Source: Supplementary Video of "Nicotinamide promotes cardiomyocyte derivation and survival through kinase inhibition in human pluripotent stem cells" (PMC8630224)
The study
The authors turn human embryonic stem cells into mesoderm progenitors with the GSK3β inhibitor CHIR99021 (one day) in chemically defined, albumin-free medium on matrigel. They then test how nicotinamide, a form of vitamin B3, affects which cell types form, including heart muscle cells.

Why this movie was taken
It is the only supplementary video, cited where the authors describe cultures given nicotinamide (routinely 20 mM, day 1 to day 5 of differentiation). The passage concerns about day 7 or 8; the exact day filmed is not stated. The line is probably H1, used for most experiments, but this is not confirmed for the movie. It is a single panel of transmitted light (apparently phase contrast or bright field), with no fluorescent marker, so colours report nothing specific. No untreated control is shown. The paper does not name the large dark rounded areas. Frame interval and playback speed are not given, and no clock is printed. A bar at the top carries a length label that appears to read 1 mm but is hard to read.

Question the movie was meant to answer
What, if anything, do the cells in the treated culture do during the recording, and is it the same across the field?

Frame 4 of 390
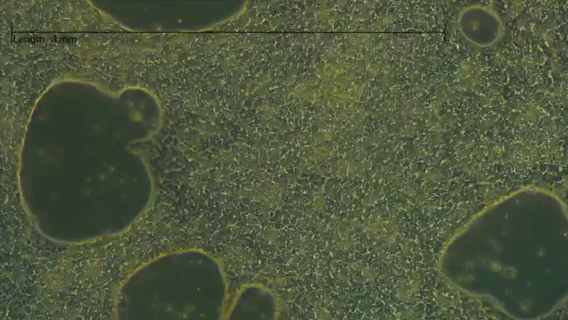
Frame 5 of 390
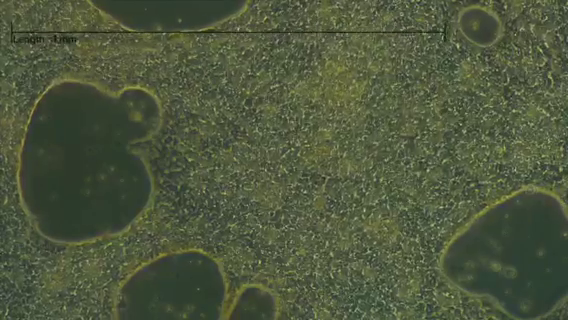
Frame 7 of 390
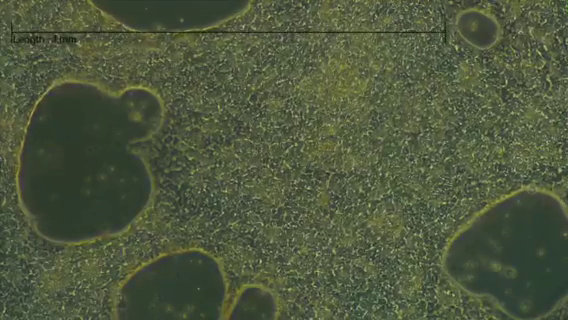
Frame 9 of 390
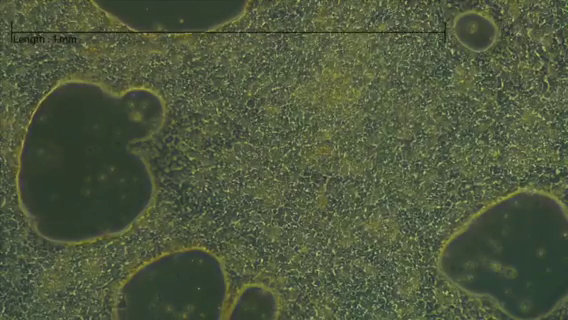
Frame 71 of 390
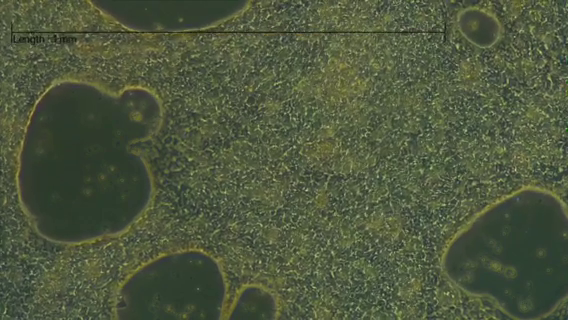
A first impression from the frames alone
Each beat has two stages, with a longer lag on release than on pull. The frames show mid-sheet tissue moving first and returning first in every beat examined. The small gap and side lobe are still drawn inward after the mid-sheet has returned. My reordered tracking puts the small-gap lag at about a tenth of a cycle on the pull and nearly a quarter on release. A simple conduction delay would shift both phases equally, so contraction duration, relaxation rate or stiffness probably differs between regions. If so, a young stem cell-derived sheet already contains mechanically distinct territories, which the background does not mention.

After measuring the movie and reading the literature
Uneven tug timing follows a rolling contraction wave
In a beating sheet of young human heart cells, the edge of one small gap is pulled slightly late and released much later than mid-sheet, and a computer sheet of identical cells crossed by one contraction wave shows a similar imbalance without needing regions of different cells.

The first reader saw that the small gap and side lobe are drawn in slightly after mid-sheet moves and are let go much later. The timing is real in this one movie. The file's frames are locally out of order, so I placed each frame by rank round the closed loop of tissue motion. Gap lags are 0.10 cycle on the pull and 0.24 on the release; lobe lags are 0.08 and 0.16. The lagging state appears in every beat with a frame in the right window: gap 28 of 28 and 46 of 46, lobe 18 of 18 and 38 of 38. Phase taken from other parts of the field gives the same lags.

The biology read into it does not follow. The argument was that conduction delay shifts pull and release equally, so regions must differ. That holds for each cell's own shortening, not for how far a point moves: in a connected sheet a point is dragged by whichever neighbours are shortening. Mid-sheet first moves up and right; the gap is then pulled down and left. Along one common direction the gap leads.

Local area change shows a shortening wave about 1.2 mm long running from upper right to lower left. The right margin peaks before mid-sheet at 190 of 202 positions, with briefer strain at all 202. The patch beside the gap shortens first, and the patch beside the lobe is nearly in step with mid-sheet. Neither holds on longer.

I simulated identical elastic cells crossed by such a wave. The gap released later than it was pulled in 24 of 24 runs with a fast-rise, slow-fall twitch, and equally in 4 of 4 with a symmetric one. The lobe is a different matter: clear imbalance appeared in only 3 of 24 runs, with the softest grip and far too much motion. The lobe therefore remains unexplained. Measured strain durations also vary between regions, unlike the model. Cell differences, attachment and mechanics hidden from a flat image cannot be separated here.

The source paper uses the video only for beating and morphology. Its electrode-array figure covers replated day-25 cells, and its bars oppose the sentence describing them. The nearest paper already shows contraction and relaxation maps that differ in such sheets. What is left is an ordinary mechanical consequence, shown for one gap. The slow wave is the part worth filming again, with timestamps, a wider field, an untreated control and calcium or voltage.

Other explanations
1. Regional differences in contraction duration, relaxation or stiffness (first reader). For: strain width differs: mid-sheet 0.68 [0.680-0.686], right margin 0.55 [0.543-0.551], beside gap 0.46 [0.451-0.460], beside lobe 0.66 [0.650-0.660]; right margin narrower at 202 of 202 positions, which overlap after smoothing and are not independent. The uniform model gives nearly equal widths and misses the lobe. Against: the gap side is shorter and earlier, not longer; strain also mixes active shortening with stretch by neighbours and out-of-plane motion. Probability as cause of the gap lag 0.1; of the lobe lag 0.3 (a stiff rim or firmer attachment there is untested); that some real regional difference exists 0.4.
2. Frame-order or tracking artefact. Against: rank phase ignores file order, two trackers agree, 4 of 4 quarters, 3 of 3 held-out phases. 0.03.
3. Pure delay with the same displacement curve everywhere. Excluded: half-widths 0.36 mid-sheet, 0.50 gap. A pure delay of contraction in a linked sheet need not give equal displacement lags.
4. Reversed time. Would make shortening slower than lengthening at 1170 of 1171 positions. 0.05.

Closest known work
Nearest, PMC7511828 (opened, passages): human iPSC cardiomyocyte sheets on electrode arrays; excitation crosses one way, yet contraction starts at several sites and relaxation at the centre; the authors point to calcium uptake and say the central region may be passively stretched. Same: contraction and relaxation maps differ, centre relaxes first. Differs: near-synchronous movement, no gaps, no wave as long as the field. Left as new: only the worked case, that unequal pull and release lags at a gap can arise from a uniform travelling wave.
PMC9299844 (opened, passages): monolayers on rigid dishes show multi-peaked, regionally variable contraction despite identical action potentials; linked-cell model. Same: motion is not a cell-by-cell readout. Differs: they invoke rigidity and cell heterogeneity, which could also apply to the residue here.
PMC13586264 (opened, passages): label-free contraction wavefronts, planar or rotating, in iPSC cardiomyocytes. Differs: no pull/release comparison in passages read.
PMC3602082 (opened, passages): spring-lattice cardiac electromechanics; no such lag in passages read.
PMC7210299 (opened, passages): conduction mapping in differentiating iPSC cardiomyocytes; no motion lags in passages read.
PMC7031392, PMC10850789 (abstracts only): self-sustained circulating waves in iPSC heart-cell tissue.

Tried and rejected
- File order as time: rejected, 93 backward steps.
- Angle round the loop as time: replaced by rank because of uneven speed (up to 0.06 cycle).
- Image registration of the right bar tick as a stationary control: failed, tissue dominates the patch (sd 1.7-2.0 px); darkest row and column used instead.
- Uniform wave as a full account of the lobe: not upheld. Release longer by 0.03 or more in 3 of 24 runs; a curved wave did not rescue it. With the measured waveform the lobe gave 0.19/0.18 to 0.23/0.41, and two runs wrapped round.
- Holes as the cause of the gap lag: little change without them.
- Relaxation lags beyond half a cycle wrap: the right-margin value (0.499) and its interval in a check are ambiguous; the patch beside the gap (-0.49) sits at the same limit, so 'relaxes earlier' rests on its earlier shortening and narrower strain.
- Positions later than mid-sheet at the right margin: 12 of 202, unexplained; may be wrap.
- Cycles to seconds: not possible.
- Strain near the bar is distorted by the fixed overlay; most top rows were masked, but the gap-side patch (rows 64-104 px) lies near it.

